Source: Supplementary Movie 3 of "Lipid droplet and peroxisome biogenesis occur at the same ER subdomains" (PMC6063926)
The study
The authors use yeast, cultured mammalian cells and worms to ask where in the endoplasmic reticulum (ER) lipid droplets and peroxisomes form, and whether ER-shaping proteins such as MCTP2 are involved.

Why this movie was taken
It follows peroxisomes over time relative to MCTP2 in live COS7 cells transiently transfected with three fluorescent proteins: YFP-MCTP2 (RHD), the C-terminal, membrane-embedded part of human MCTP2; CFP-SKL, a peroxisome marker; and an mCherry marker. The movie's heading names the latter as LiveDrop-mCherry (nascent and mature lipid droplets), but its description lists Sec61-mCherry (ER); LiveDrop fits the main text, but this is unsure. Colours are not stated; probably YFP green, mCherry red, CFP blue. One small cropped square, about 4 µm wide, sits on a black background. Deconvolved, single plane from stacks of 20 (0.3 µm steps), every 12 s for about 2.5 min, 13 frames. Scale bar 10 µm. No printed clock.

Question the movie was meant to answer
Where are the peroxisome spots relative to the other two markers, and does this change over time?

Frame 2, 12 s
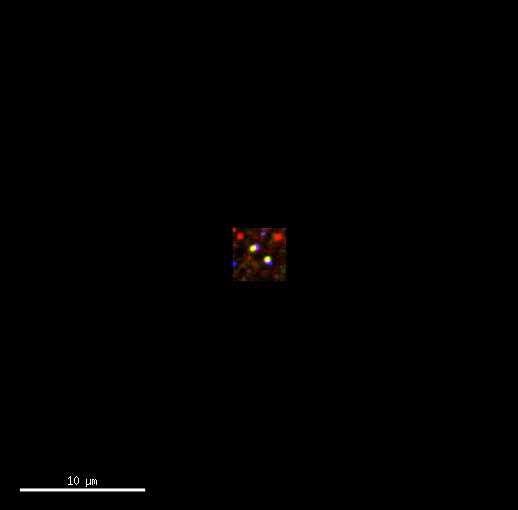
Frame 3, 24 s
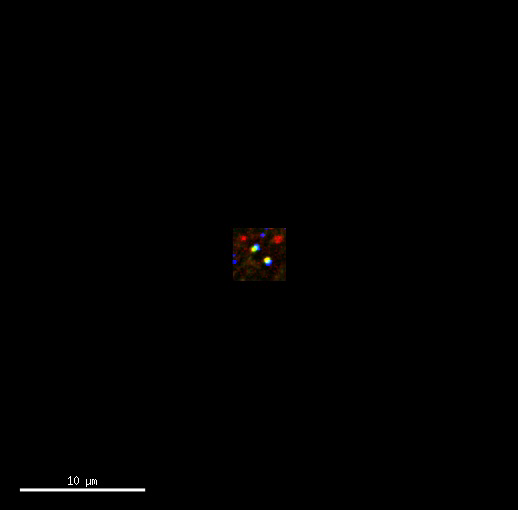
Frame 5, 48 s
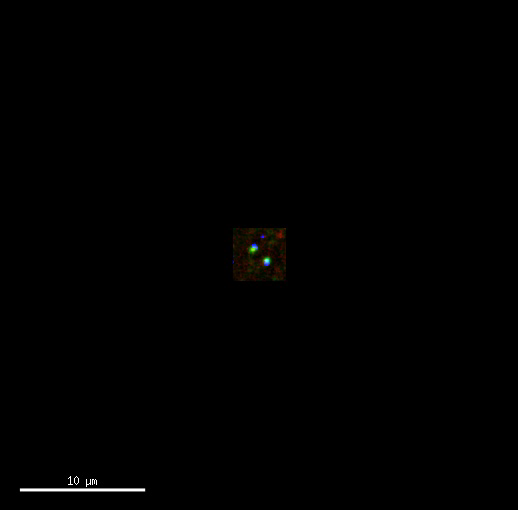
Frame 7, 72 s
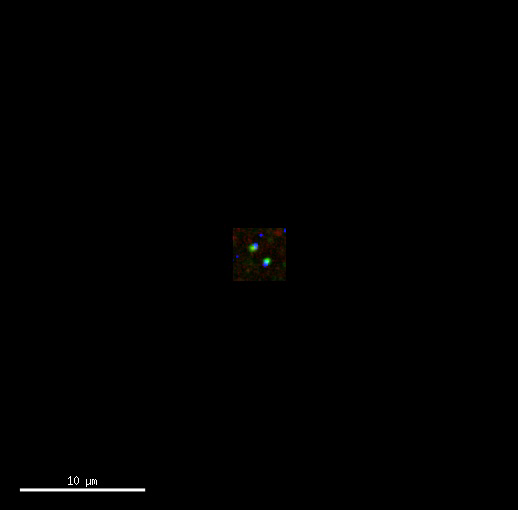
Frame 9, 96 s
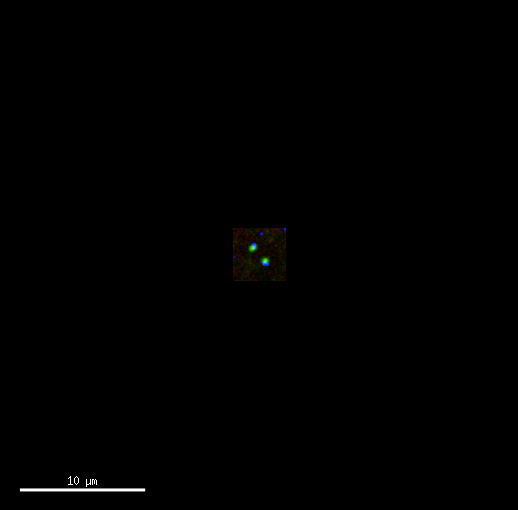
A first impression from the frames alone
The two MCTP2 sites swing like the ends of one rod, and the lone peroxisome does not follow. Seen in frames: between 48 and 60 s the upper site moves one way and the lower site the opposite way. By my rough reading of the contact sheets, their separation stays near 1.4 µm and their midpoint hardly moves, while the line joining them turns by about 20°. Most of that turn is undone by 72 s. From 72 s the axis seems to stay roughly 5-10° from its early orientation, so the return looks incomplete. The upper peroxisome goes with its site and the lower one follows the outward step. The lone peroxisome would shift by about 0.4-0.5 µm sideways if the whole field turned, but it moves only about 0.2 µm in another direction. Inference: the sites may sit on one mechanically continuous ER element, such as a tubule or sheet edge, that swivels and carries its peroxisomes. This adds to the notes, which treat the opposite motions as separate local steps. It also gives the lone peroxisome a different role: it is equally confined, but apparently not coupled to the same element. Caveats: this is one event, steps are 12 s apart, and the upper punctum is dim at 60 s, so its centre is uncertain.

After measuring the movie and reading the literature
Two ER spots swivel together once
In one pair of protein spots on a cell's membrane network, the line joining them turned by 19 degrees in 12 seconds and mostly back in the next 12, which hints that the spots are loosely linked, but the gap changed on the way back and no linking membrane was seen.

What cannot be tested comes first. The movie is a single plane at 12 s steps and its red marker has faded by 48 s, so whether one ER strand joins the two MCTP2 sites is not visible at the event.

What is seen is 1 event in 1 pair. The line joining the sites turns +19.0° between frames 5 and 6 and -15.2° between frames 6 and 7; the other ten steps are 6.2° or less. The upper site moves 0.30 µm and the lower 0.17 µm in almost exactly opposite directions, and the midpoint hardly moves. The upper spot is dim and wide at 60 s, but the lower is sharp and moves too.

The turn is local. The lone peroxisome does not make the displacement a field rotation needs, and the dim green background shows no rotation, with a control that recovers 20°. A left-edge peroxisome moved partly in the rotation direction, but two spots lie there and its identity is uncertain. An object off the joining line need not follow a linked pair, so the lone peroxisome does not test coupling (inference).

Evidence on a link is mixed. For it: outside the event the sites' relative motion along the axis is half that across it, more than shuffling explains (p = 0.018), and none of six Movie 2 pairs behaves so. Against it: the gap stretches by 0.18 µm on the return, so the pair is not rigid in the image plane; no bridge is seen; and somewhere among 12 random steps, opposition plus a sizeable turn is expected in 4.4%. All these tests were chosen after the event was noticed.

Carriage of peroxisomes is not established. The upper one steps with its site, but makes equally large steps when the site is still, and the lower one does not follow on the return. The residual turn of about 7° fits slow drift.

The swing and return repeats in 0 of 6 full-length Movie 2 pairs; Movie 1 is too slow. The paper reports stable puncta and stable or transient peroxisome association, not this motion. Sideways, hinged and driven motion of ER tubules is already described. The best reading is ordinary ER motion carrying two loosely linked sites (45%), with a local push on unlinked sites next (30%). 3D stacks at 1 s with a photostable ER marker would decide.

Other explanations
(a) Local disturbance, such as something passing between, pushing two unlinked sites apart in opposite directions: 30%. For: one frame, returns about 80% in angle, length not kept on return. Against: length is constrained outside the event too. Untested: no marker for another organelle.

(b) Independent motion that happened to oppose: 17%. For: a step with cosine -0.985 or below somewhere in 12 steps is expected by chance in 49%, and opposed plus a turn of 15° or more in 4.4%; separation this well kept on the way out has p = 0.14. Against: a 19° turn in any of 12 steps, p = 0.003 with random directions.

(c) Focus, blur or motion while a 20-plane stack was taken: 7% as the whole cause. For: upper spot dim and wide at f6. Against: the lower spot, sharp and bright, also moved 0.17 µm. The matching CFP step is weak support, because similar CFP steps occur when the site is still.

(d) Whole-field drift or turn: under 1%. Background shows 0° with a working control. The one uncertain left-edge peroxisome is the only contrary reading.

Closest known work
Nearest: PMC8355327 (opened, passages): established ER tubules in Vero cells oscillate sideways, some hinged at one end, some actively driven. Same: local reversible turning of ER. Differs: tubules imaged directly, no MCTP2 or peroxisomes. Left as new: only that two MCTP2 sites made one opposed swing.
PMC5705721 (opened, passages): tubules as semi-flexible fibres under tension, persistence length about 3 µm, so a fairly stiff 1.4 µm stretch is expected.
PMC5294785 (opened, passages): ACBD5-VAPB attaches peroxisomes to ER; loss increases their movement. No paired sites.
PMC13537348 (opened, passages): MCTP1/2 at several ER contact sites; no site motion in the passages read.
PMC8351558 (later MCTP paper): tried, not in the open collection.
PMC11494354: seen in search only, ER as an active liquid network with mobile junctions.

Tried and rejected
First crop was wrong and black. Whole-field turn rejected. Background registration took three versions: one included inset edges, one was contaminated by spot halos and had a broad plateau toward +28° at f5-f6 (not used), one masked both and passed its control. Red could not register the ER at the event, having faded. The left-edge peroxisome is cut by the border and ambiguous. Automatic 'tracks' in Movie 1's scale bar and clock were discarded. My first reading that the pair shows no coupling outside the event was withdrawn: total steps are only weakly correlated (+0.20, p = 0.07), but the along-axis part is (+0.63), as a link predicts. My first use of the upper CFP step as proof of carriage was also withdrawn.

